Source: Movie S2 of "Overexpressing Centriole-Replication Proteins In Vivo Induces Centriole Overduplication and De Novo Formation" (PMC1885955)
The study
The authors express GFP fusions of three proteins needed for centriole replication (DSas-6, DSas-4 and Sak) above their normal levels in flies, and examine centriole number and behaviour in embryos, larval brains, testes, ovaries and unfertilized eggs.

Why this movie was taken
It follows centrioles in a living early syncytial embryo expressing GFP-DSas-6 from the ubiquitin promoter (moderate overexpression in all tissues). It continues Movie S1, which starts at telophase and runs into interphase; this part includes the end of the next mitosis. Single panel, greyscale, spinning disc confocal. Bright dots are GFP-DSas-6 at centrioles; two centrioles lying close together may appear as one dot. Nuclei, DNA and microtubules are not labelled. In the first frame, two arrows (top left) and three arrowheads (right) mark centrioles the authors chose to follow. The printed clock runs from 0 to about 778 s over 238 frames, averaging about 3.3 s per frame. No scale bar is shown.

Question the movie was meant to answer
How do the marked centrioles behave over this period, compared with each other and with the unmarked centrioles around them?

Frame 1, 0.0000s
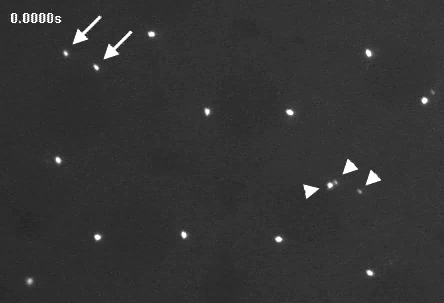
The centrioles here belong to an early fly embryo in which many nuclei share one cytoplasm. In other work on these embryos, nuclei divide almost synchronously every 10 to 20 minutes, and each spindle pole normally carries a centriole pair. The pair disengages around the end of mitosis, and each centriole then builds one daughter at its side, so centriole number doubles once per cycle. DSas-6 is a core part of the cartwheel that starts the daughter, so excess protein might let a mother build extra daughters or let centrioles form without one. The movie tests whether the marked centrioles then duplicate and organise poles as their neighbours do.

Most GFP-DSas-6 dots are now bright, widely spaced and often slightly elongated, as expected if each holds an unresolved centriole pair. The two arrowed dots are smaller, dimmer and unusually close together; they may be single centrioles, though brightness cannot prove that. The arrowheads mark a bright dot, a faint one almost touching it and another faint one a short way off, probably small supernumerary centrioles. An unmarked bright dot near the edge also has a faint companion. With nuclei and spindles unlabelled, one frame cannot fix the cell-cycle stage or tell whether any dot acts as a pole.

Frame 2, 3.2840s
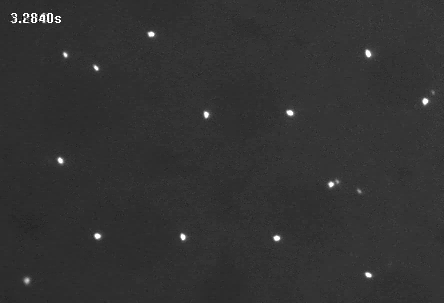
No centriole splits, appears or vanishes in these 3 seconds, which is expected when duplication and separation take minutes. The faint GFP-DSas-6 dots persist in both frames, so they are real structures rather than noise, including the weak companion beside the unmarked bright centriole near the edge.

The centrioles do shift slightly, and in different directions: some move noticeably while others hardly move, so this is not simply the whole embryo drifting. Each is probably being jostled by cytoplasmic flow or by forces on its own microtubules, though a single step cannot separate these.

The bright arrowhead-marked centriole and its close faint neighbour shift roughly together, while the more distant faint dot barely moves. That fits the close pair being tethered or carried in the same local cytoplasm, but one step is weak evidence. The two arrowed centrioles keep their spacing, with no sign yet of behaving differently from their neighbours.

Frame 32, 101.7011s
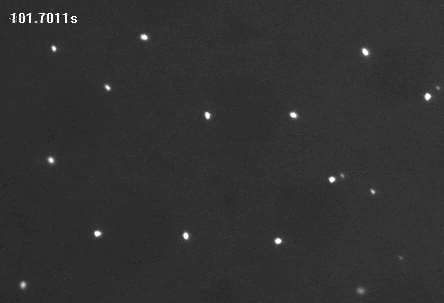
The two arrowed centrioles are moving steadily apart, roughly doubling their separation in about 100 s, while several neighbouring bright centrioles keep nearly constant spacing. Neither visibly splits, and both remain dimmer than most neighbours. In other fly embryos, centrosomes separate around the nucleus by microtubule motors and cortical pulling, so this sustained movement suggests that each arrowed centriole organises microtubules, perhaps as a single centriole catching up with already separated centrosomes. Spindle elongation could look similar without a nuclear or microtubule label.

The faint arrowhead-marked centrioles also retreat from their bright neighbour: the near one opens a clear gap and the farther one moves well away. This weakens my earlier suggestion that the close pair is tethered. Another faint dot moves away from a bright centriole near the lower edge, which itself dims and blurs, probably by leaving focus. These satellites may have microtubules of their own, but nothing yet shows that they duplicate or form poles.

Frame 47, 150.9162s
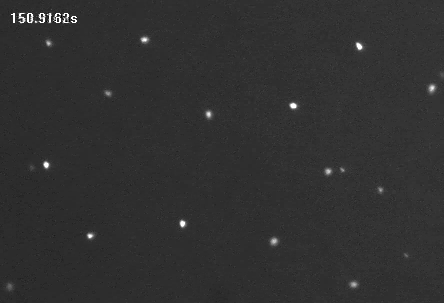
The two arrowed centrioles keep moving apart, but more slowly than before, adding nearly a fifth to their separation in about 50 s. Each remains a single GFP-DSas-6 dot, so they are separating without visibly multiplying. They are probably being pushed or pulled along microtubules around a nucleus, or on an assembling spindle, toward the wider spacing their bright neighbours already have. Those neighbours shift individually, but several pairs hardly change spacing.

The faint arrowhead-marked centrioles also drift outward, each widening its distance from the bright dot by roughly a quarter to a third, so whatever separates the satellites is still acting on both.

A further faint satellite beside a bright centriole near the left margin, only barely detectable before, sharpens at about 115 s. It lies at nearly the same distance from that centriole as its earlier dim trace did, so it came into focus rather than formed or budded off here. The bright centriole near the lower edge sharpens over the same period, supporting the view that its earlier dimming was loss of focus.

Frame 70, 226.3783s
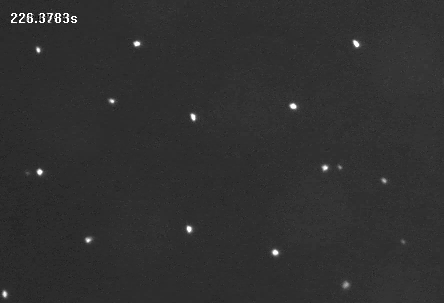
The arrowed centrioles keep separating, adding about 15% to their spacing in 75 s, but they are no longer unusual in this: several bright neighbours now move apart too. One central pair widens steadily by nearly a fifth, and a bright centriole at the right edge moves away from its likely partner until it leaves the field. My earlier contrast with neighbours of nearly constant spacing therefore no longer holds. Centrosomes are probably moving toward opposite sides of their nuclei as mitosis approaches, although early spindle assembly could look similar.

The satellites behave differently from one another. The near arrowhead-marked one holds its gap, the farther one drifts slightly outward, and the faint centriole near the lower edge gains about a fifth in distance from its bright neighbour. The satellite at the left stays close. They may differ in how well they engage microtubules.

No followed dot visibly splits. The arrowed centrioles look sharper at the end, but their brightness fluctuates with focus, so this is not evidence of growth.

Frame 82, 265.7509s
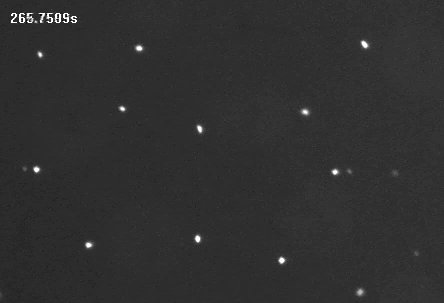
The arrowed centrioles have caught up with the paired bright centrioles: they move about 9% further apart, and their spacing now falls within the range of those pairs. Movie S1, the preceding part of the recording, shows which bright centrosomes are sisters, and the sister pairs that remain in view all widen here: the lower-left pair by about 8%, the central one by about 7% and the right-hand one, which includes the arrowheaded centriole, by about 5%. Neighbours from different nuclei do not share this trend. Sister centrosomes are therefore probably still moving toward opposite sides of their nuclei or becoming poles of forming spindles; without a spindle label, prophase separation remains possible.

Most centrioles to the right also drift the same way, probably with flowing cytoplasm or whole-embryo movement, so changes in spacing are more informative than movement alone.

The satellites have stopped retreating. The near arrowhead-marked one keeps its gap, while the farther one swings around its bright neighbour at nearly constant distance, blurring as it apparently leaves focus. Whatever moved them outward has weakened or is balanced. No followed centriole visibly divides.

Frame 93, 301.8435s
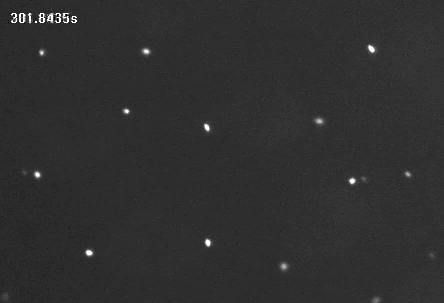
The arrowed centrioles now behave like their bright neighbours: they end about 5% further apart after holding steady for most of these 36 s, while the sister pairs also lengthen gently, the central and right-hand ones by about 5% and the lower-left one by about 8%. The bright left-hand centrosome, which Movie S1 shows is the sister of the centrosome that gave rise to both arrowed dots, moves about 3% away from the inner one. Gains this small suggest that centrosomes are settling at opposite sides of their nuclei or on forming spindles, not undergoing a sharp anaphase-like separation.

The right-hand pair also swings as its satellite-bearing centriole moves sideways much further than its partner, so this shared axis rotates. The partner and one central centriole blur as they apparently leave focus, so their true spacing may be underestimated.

The near arrowhead-marked satellite now moves steadily closer to its bright neighbour, closing its gap by roughly 15%. The farther one also ends slightly closer and sharpens again, so its earlier blurring was focus. Outward movement has reversed, perhaps because spindle microtubules draw satellites poleward. No centriole visibly splits.

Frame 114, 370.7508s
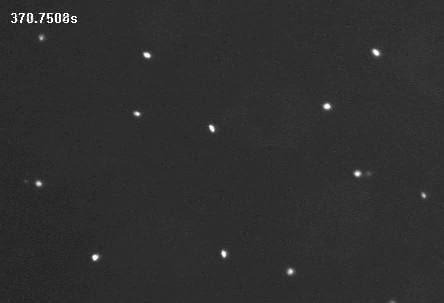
The arrowed centrioles separate by nearly another fifth, but they are probably not simply the two poles of one spindle. Movie S1 shows both arising from one centrosome whose sister is the bright left-hand one, so all three should share a nucleus. By the end they form a roughly equal triangle: the left centrosome is about as far from the inner arrowed dot as the two arrowed dots are from each other, and only a little further from the outer one. The inner dot may be the pole opposite the left centrosome and the outer one an extra, perhaps third pole, though no spindle is labelled.

The outer dot also jumps away from the left centrosome between about 340 and 355 s, lengthening that distance by about 14%, while the inner dot and nearby bright centrioles hardly move. Something pulls on it alone, probably through its own microtubules.

The sister pairs lengthen more gently, by about 5–9%, as expected of spindles still assembling or just beginning to elongate. The two upper-right centrioles approach by nearly a fifth; they belong to different nuclei.

The farther arrowhead-marked dot moves outward again by about a fifth. The near satellite and the left one stay beside their bright centrioles, perhaps held near those poles. No followed centriole visibly splits.

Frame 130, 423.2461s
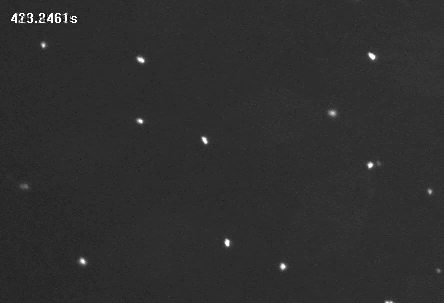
Spindle elongation probably begins in this interval, and it is shared: all three bright sister pairs followed from Movie S1 lengthen by about 11–15%, and the left-hand centrosome moves about 9% away from the inner arrowed centriole. Neighbours from different nuclei converge over the same period, in two cases by 12–17%, as expected if lengthening spindles push adjacent poles together. Chromosomes are unlabelled, so anaphase remains an inference.

The two arrowed centrioles do not take part in this as a pair: their spacing dips by about 5% and recovers, and the outer one gets no further from the left centrosome. The axis that elongates therefore runs from the left centrosome to the inner arrowed centriole, leaving the outer one as a bystander or weak extra pole. Each stays single and smaller than most neighbours.

A bright centrosome that had blurred and dipped out at the lower edge returns at about 420 s as two adjoining dots, the first sign of a mother and daughter coming apart.

The near arrowhead-marked satellite closes its gap by about a fifth and the farther one comes slightly closer, perhaps drawn poleward along microtubules. The left satellite is lost as its bright centriole blurs out of focus.

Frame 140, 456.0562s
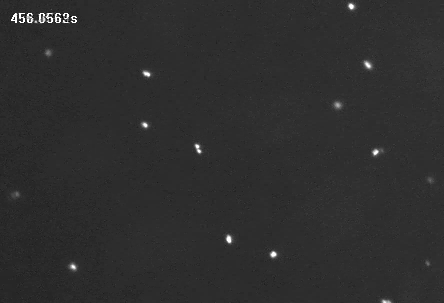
One bright central centriole dot now resolves into two, the first split that can be followed from start to finish. It is elongated at the start, notched by about 440 s, and two dots by the end, separating along its original long axis. This is probably a mother and daughter disengaging, as is known around mitotic exit (PMC4046630), rather than new duplication; a tilting pair is less likely but possible. The lower-edge centrosome remains double, so this is the second to come apart.

The sister pairs lengthen together by roughly 8–12%, as does the distance from the left centrosome to the inner arrowed centriole, while closer neighbours approach by about 15–30%. Elongating anaphase spindles would produce both, by pushing poles of adjacent spindles together, though spindles remain unlabelled.

The arrowed centrioles keep their spacing within a few percent, and the outer one hardly moves from the left centrosome, so it again stays out of the elongation. The inner one is sharp and single; the outer one blurs out of focus. The near arrowhead-marked satellite closes its gap by about a quarter, still being drawn toward, or held near, that pole.

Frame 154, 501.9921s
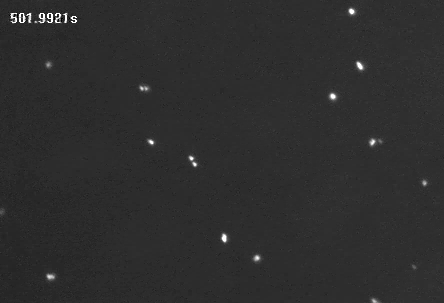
Centriole disengagement spreads through the unmarked centrosomes while spindles probably finish elongating. An elongated, unmarked dot at the upper left, a neighbour of the arrowed centrioles, resolves into two from about 462 s and is clearly double by 472 s. The lower-left centriole also becomes two-lobed by the end. The inner arrowed centriole, in sharp focus just below that upper-left double, stays one compact dot, and the blurred outer one shows no second dot either. Being single and smaller than its neighbours, the inner one either has no daughter yet or still holds it tightly.

The central pair that split earlier widens slightly, then holds, so disengagement does not immediately produce long-range separation. The sister pairs lengthen by another 6–13%, as does the left-to-inner-arrowed axis, while the two arrowed centrioles move only about 6% apart. Three sets of neighbouring poles converge by about a fifth. This supports late anaphase or telophase despite unlabelled spindles.

The near arrowhead-marked satellite reverses, its gap reopening by about a quarter. It stays faint and single, and thus is not visibly following its neighbours' splitting.

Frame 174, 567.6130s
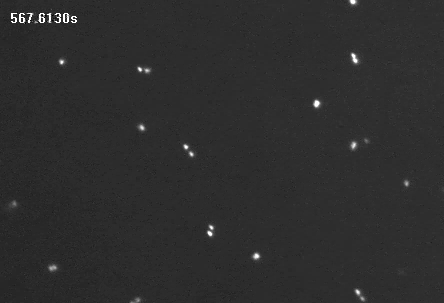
Centrioles keep disengaging one by one as spindle elongation ends. A bright lower-central centriole deepens its notch from about 525 s and is two dots by 558 s, and the elongated upper-right one becomes two-lobed; the lower-edge centrosome, double for some time, moves back into view. Products of the earlier splits widen their gaps by roughly a third to a half. This staggered order suggests local variation in loosening mother from daughter.

The bright sister pairs, longest at about 495–515 s, now shorten by about 9–11%, and two sets of converged neighbours move about 35–45% apart. Elongating spindles are probably no longer pushing neighbouring poles together, as expected in telophase. The arrowed pair also shortens, by about 19%, rather more than half of it before 535 s.

Both arrowed centrioles remain single. The outer one is in sharp focus for much of this period, and the inner one at its start, so focus alone does not explain why neither shows the second dot now seen at several unmarked centrosomes. They may lack daughters, disengage late or hold a pair end-on. The near arrowhead-marked satellite retreats gradually, nearly doubling its gap, perhaps as polar microtubules reorganise, and remains single.

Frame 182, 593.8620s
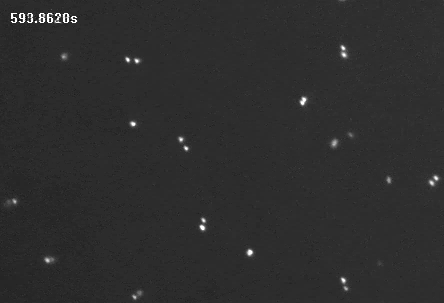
Disengagement is now the common state among the bright unmarked centrosomes, though it is still staggered. The upper-right centriole goes from two-lobed to two separate dots, widening its gap by about a third. Its very bright neighbour stays compact until about 590 s and then shows a notch. The older splits at the upper left, centre and lower centre widen by roughly 15–25%, so freed mothers and daughters keep moving apart slowly. Another centrosome enters from the right already double.

The inner arrowed centriole is sharp at the end and still one compact dot, so it now lags most of its neighbours in a way that focus does not explain. The outer one also shows one dot, but it blurs, so this is weaker evidence. The two draw about 7% closer. One bright unmarked centriole at the lower centre is likewise still single, so lateness is not unique to the marked dots. Most dots drift the same way, fastest on the right, suggesting cytoplasmic flow, but the outer arrowed one does not follow.

The near arrowhead-marked satellite retreats by about a third, still single. Its bright neighbour looks briefly two-lobed near 580 s, then blurs, so its splitting remains unproven.

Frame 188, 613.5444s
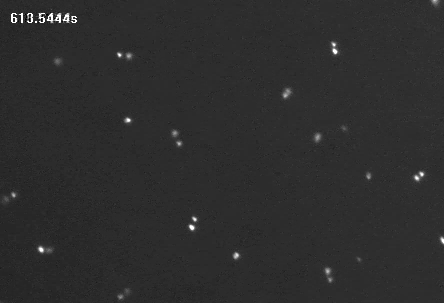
Disengagement reaches still more unmarked centrosomes. The very bright upper-right centriole, only notched before, is clearly two touching dots by 597 s, then blurs without separating further. At the lower left, the two-lobed centrosome now resolves into a bright dot and a dim partner. Centrosomes that split earlier widen only slightly: the upper-left and central pairs gain about 5–10%, while the lower-right and right-edge doubles hold, so mother and daughter probably stay loosely associated after release.

The inner arrowed centriole remains sharp for most of the interval and is still a single dot, as is one unmarked centriole at the lower centre. The outer arrowed centriole blurs further, so its lack of a second dot is uninformative. The two come about 5% closer.

The near arrowhead-marked satellite lengthens its gap by about half. Both dots drift with the leftward flow, but its bright neighbour moves much further, so the satellite is mostly being left behind. It is therefore probably only weakly coupled to that centrosome, and its widening gap need not mean active retreat. It remains single, and its blurred neighbour shows no clear split.

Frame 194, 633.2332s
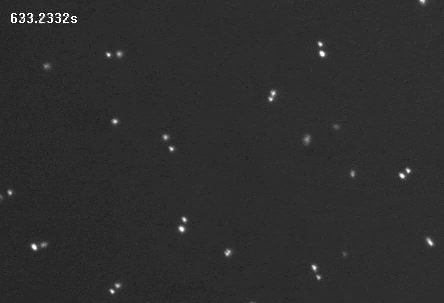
Disengagement is nearly complete among the bright unmarked centrosomes, and freed mothers and daughters move further apart. The very bright upper-right centriole sharpens and opens from touching lobes into two dots. Of the two remaining bright holdouts, the unmarked one at the lower centre becomes notched by about 627 s, while the inner arrowed centriole stays single.

The upper-right and right-edge doubles widen by about a third and most older ones, including the upper-left pair, by 10–20%. Separation is slow but continuing, perhaps the start of centrosome separation around new nuclei, although nuclei remain unlabelled.

The outer arrowed centriole sharpens slightly around 623–630 s yet shows one dot. Neither arrowed centriole has therefore visibly come apart while almost every unmarked centrosome has, which suggests that their daughters are absent, younger or released later; an end-on pair is still possible. They end about 3% closer together.

The near arrowhead-marked satellite gains only about 10–15% in gap, mostly after 627 s, again lagging behind its bright neighbour in the leftward flow. It remains faint and single, and its blurred neighbour remains unresolved.

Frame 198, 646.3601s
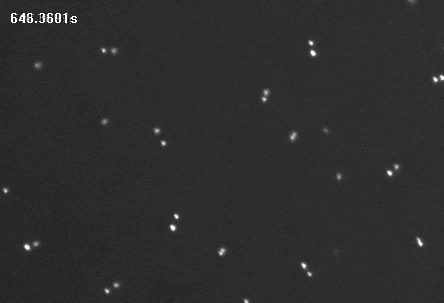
The last unmarked centrosomes are loosening, including the bright one beside the arrowhead-marked satellites. That centriole sharpens as it returns to focus and shows two lobes by 646 s, so it probably carried an ordinary mother-daughter pair that focus had hidden. The lower-central one stays notched, while another centrosome drifts in from the right already double. Freed centrioles continue to separate, but unevenly: the lower-central and right-edge doubles open by roughly a fifth and the older central split by about a tenth, while the upper-left and lower-right doubles hold. Each pair probably depends on its own microtubule forces and remaining linkage.

The two arrowed centrioles are now the exceptions. Both still show one dot, but both are blurred by the end, so a split could be missed here. Their spacing hardly changes.

The near satellite now nearly keeps pace with its bright neighbour in the leftward flow, so its gap almost stops widening, and the farther one gains about 5%. Both remain single while their neighbour divides. The faint satellite near the lower edge fades, probably leaving focus rather than disassembling.

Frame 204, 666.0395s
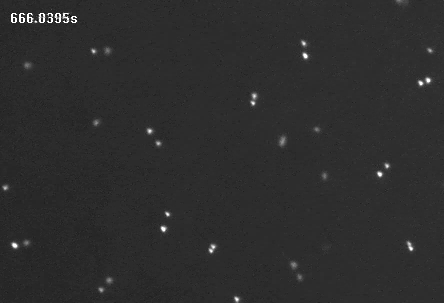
Freed centrioles are now separating as independent units in most places, probably pushed or pulled along microtubules around newly forming nuclei. The upper-left pair, which had been holding, widens by about 30–35%, as do the lower-central, lower-right and lower-left doubles. Several others gain 10–20%, while the older central split barely changes. Disengagement also continues: the notched lower-central centriole becomes two touching dots, and an elongated one near the right margin resolves into two.

The arrowed centrioles do not join in visibly. Both drift with the leftward flow at nearly constant distance from each other and still show one dot, though both remain too blurred to exclude a pair.

The arrowhead-marked satellites remain apparently single and move independently: the near one's gap grows by about 5–10% while the farther one comes about 10% closer. Their bright neighbour keeps its elongated, two-lobed shape but blurs. The faint lower-edge satellite is still barely visible, consistent with lost focus rather than disassembly.

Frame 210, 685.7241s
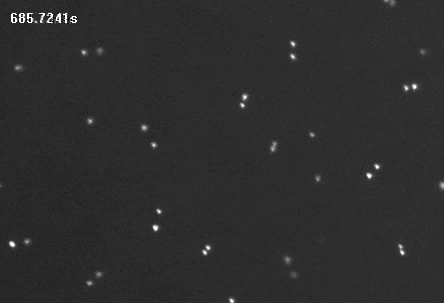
The bright centrosome beside the arrowhead-marked satellites has now visibly disengaged: its GFP-DSas-6 signal sharpens from a blurred, elongated shape into two adjoining dots. This supports the earlier view that it carried a mother-daughter pair hidden by focus. Its near satellite also sharpens yet stays single, and the farther one shows no second dot, so neither visibly follows its neighbour's cycle. The near one's gap grows by about 10–15% as it lags the leftward flow, while the farther one holds its distance, again suggesting loose coupling.

Freed centrioles elsewhere keep separating unevenly. Doubles at the left, left-centre and lower centre widen by about 20–30%, the upper-left pair by about 15%, and the upper-right and right-edge pairs change little. Local microtubule forces, perhaps around new nuclei, probably set each pace.

The arrowed centrioles keep their spacing. The inner one regains some focus and is still a single round dot, so it remains behind its neighbours. The outer one looks slightly elongated at the end, but is too blurred to call a pair.

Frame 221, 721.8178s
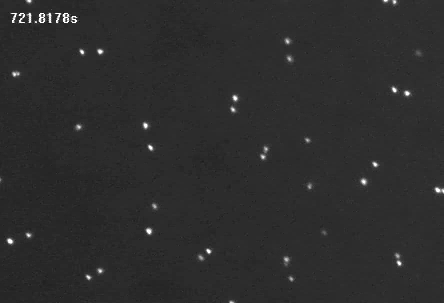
The outer arrowed centriole now shows two touching GFP-DSas-6 dots as it sharpens between about 709 and 722 s, so it has a partner. It had been blurred for most of the time since about 575 s, so the moment of release is unknown. The inner arrowed centriole looks briefly oblong while blurred, then refocuses as essentially one dot, the only followed bright centrosome not yet double. If both began as singles, the outer one has now duplicated during this cycle, later or less visibly than most neighbours.

Freed centrioles separate faster in many places: the right-hand pair gains about 70%, and the lower-central and upper-right pairs roughly 40–50%, probably driven by microtubules around re-forming nuclei. The upper-left pair gains little more than a tenth.

Both arrowhead-marked satellites still look single, while their bright neighbour's two centrioles move about 50% apart. The lower-edge satellite reappears, confirming lost focus rather than disassembly, also as one dot. Near it, the brighter member of an already separated pair shows a faint extra lobe, possibly a supernumerary centriole.

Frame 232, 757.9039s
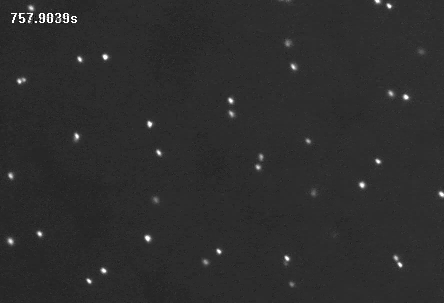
The inner arrowed centriole begins to show a partner. It is nearly single at the start, then a dimmer second lobe appears beside it from about 725–735 s and persists while its orientation changes. This is probably a late-disengaging pair seen obliquely, though a newly forming daughter is possible. The outer arrowed centrosome keeps its two dots throughout and opens slightly. Both arrowed centrioles thus acquire partners, but they are still almost touching while their neighbours' freed centrioles are already far apart, so the two marked sisters are late together.

Those neighbours now move apart quickly, probably driven by microtubules around re-forming nuclei. Many pairs, including the upper-left one, widen by about 30–60%, but some upper-right and central pairs gain only about 15–25% and the lower-right pair none, so separation is still locally paced.

The faint satellites on the right still show single dots as their neighbours separate, though several are blurred and the lower-edge one fades, probably out of focus. The faint extra lobe beside one lower centriole persists as its pair widens by about 30%, strengthening the case for a real supernumerary centriole, although a newly forming daughter is possible.

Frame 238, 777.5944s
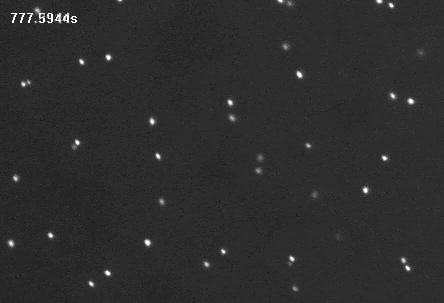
The inner arrowed centriole now resolves into two distinct dots, about 50 s after the outer one was first seen double. The two arrowed dots seen at the start have thus become four. Movie S1 shows both coming from one centrosome that split early, in interphase, so each was probably a single centriole that has since duplicated; unresolved starting pairs would give the same count. The outer pair opens by about 20%, and in both the second dot is fainter, as a younger daughter might be.

Freed centrioles keep separating almost everywhere else, probably driven apart by microtubules around re-forming nuclei. Widely spaced pairs at the left, upper right and right gain about 30%, central pairs 10–20%, and the upper-left pair under 10%, perhaps because it separated earlier. Most centrioles shift slightly rightward, so the leftward flow has stopped or reversed.

The faint dots on the right remain single as their bright neighbours separate, so none visibly duplicated or segregated, though several are blurred. The extra lobe beside the lower centriole persists at a nearly constant distance, still favouring a supernumerary centriole over a focus artefact.

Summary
In this syncytial embryo, centriole pairs apparently serve as spindle poles and then release mother from daughter as mitosis ends; the two arrowed centrioles do so last. Movie S1 shows that both came from one centrosome that split early, in interphase, and that its sister is the bright left-hand centrosome. From 0 to about 265 s the arrowed dots nearly tripled their spacing, probably carried by microtubule motors. From about 371 to 502 s bright sister centrosomes moved 30–40% further apart while neighbouring poles converged, as expected of anaphase spindles; spindles were unlabelled, so this is inferred. The left centrosome and the inner arrowed dot shared that elongation (about 37%), but the outer arrowed dot hardly did. Disengagement was visible at the lower edge by about 420 s and at a central centrosome by about 440 s, and reached most unmarked ones by about 650 s. Freed centrioles then drifted apart, fastest after about 700 s, probably around re-forming nuclei. The faint satellites stayed apparently single throughout.

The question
The movie largely answers this. The arrowed centrioles start close together and dim (0 s), separate widely, and each becomes two (outer seen by 722 s, inner from about 730 s and clearly by 775 s), giving four. So each can duplicate and release a partner like unmarked centrosomes, but late: the inner one was sharp and single at about 594 s, when most neighbours were double. The outer one was single in focus until about 565 s and blurred for most of the time until it appeared double. Assembly of daughters was not seen. Among the arrowheads, the bright centriole splits like its neighbours (646–686 s), while its two faint companions drift away and show no second dot. Focus and resolution limit that negative result, and pole activity cannot be shown without microtubules.

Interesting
1. Both arrowed sisters are late, although unmarked centrosomes in the same cytoplasm spread their own splits over about 240 s. In flies a new centriole recruits Asterless only around disengagement and needs it to duplicate (PMC4046630), so centrioles released early may start their daughters late. The delay is fairly certain for the inner one; the cause is a guess. Imaging Asterless with GFP-DSas-6 through both cycles would test it.

2. One nucleus seems to have three centrosomes, and the outer arrowed one stays out of the elongation. It may be a weak third pole or lie off the spindle; confidence is moderate that it behaves differently, low about why. Labelling microtubules and chromosomes would decide.

3. The near satellite is about half again as bright late (after 705 s) as in its early sharp frames (75–260 s), while the farther one is no brighter. It may be growing toward a centriole that could duplicate next cycle; focus could explain it, so confidence is low. Separately, a faint lobe persists from about 722 s beside the brighter member of a lower pair, whose centrosome already had a satellite nearby at the start. Movie S1 shows an arrowheaded satellite budding from a bright centriole in interphase, so the lobe may be a new one, or an ordinary daughter. Z-stacks through another cycle and embryos with normal DSas-6 levels would test both.

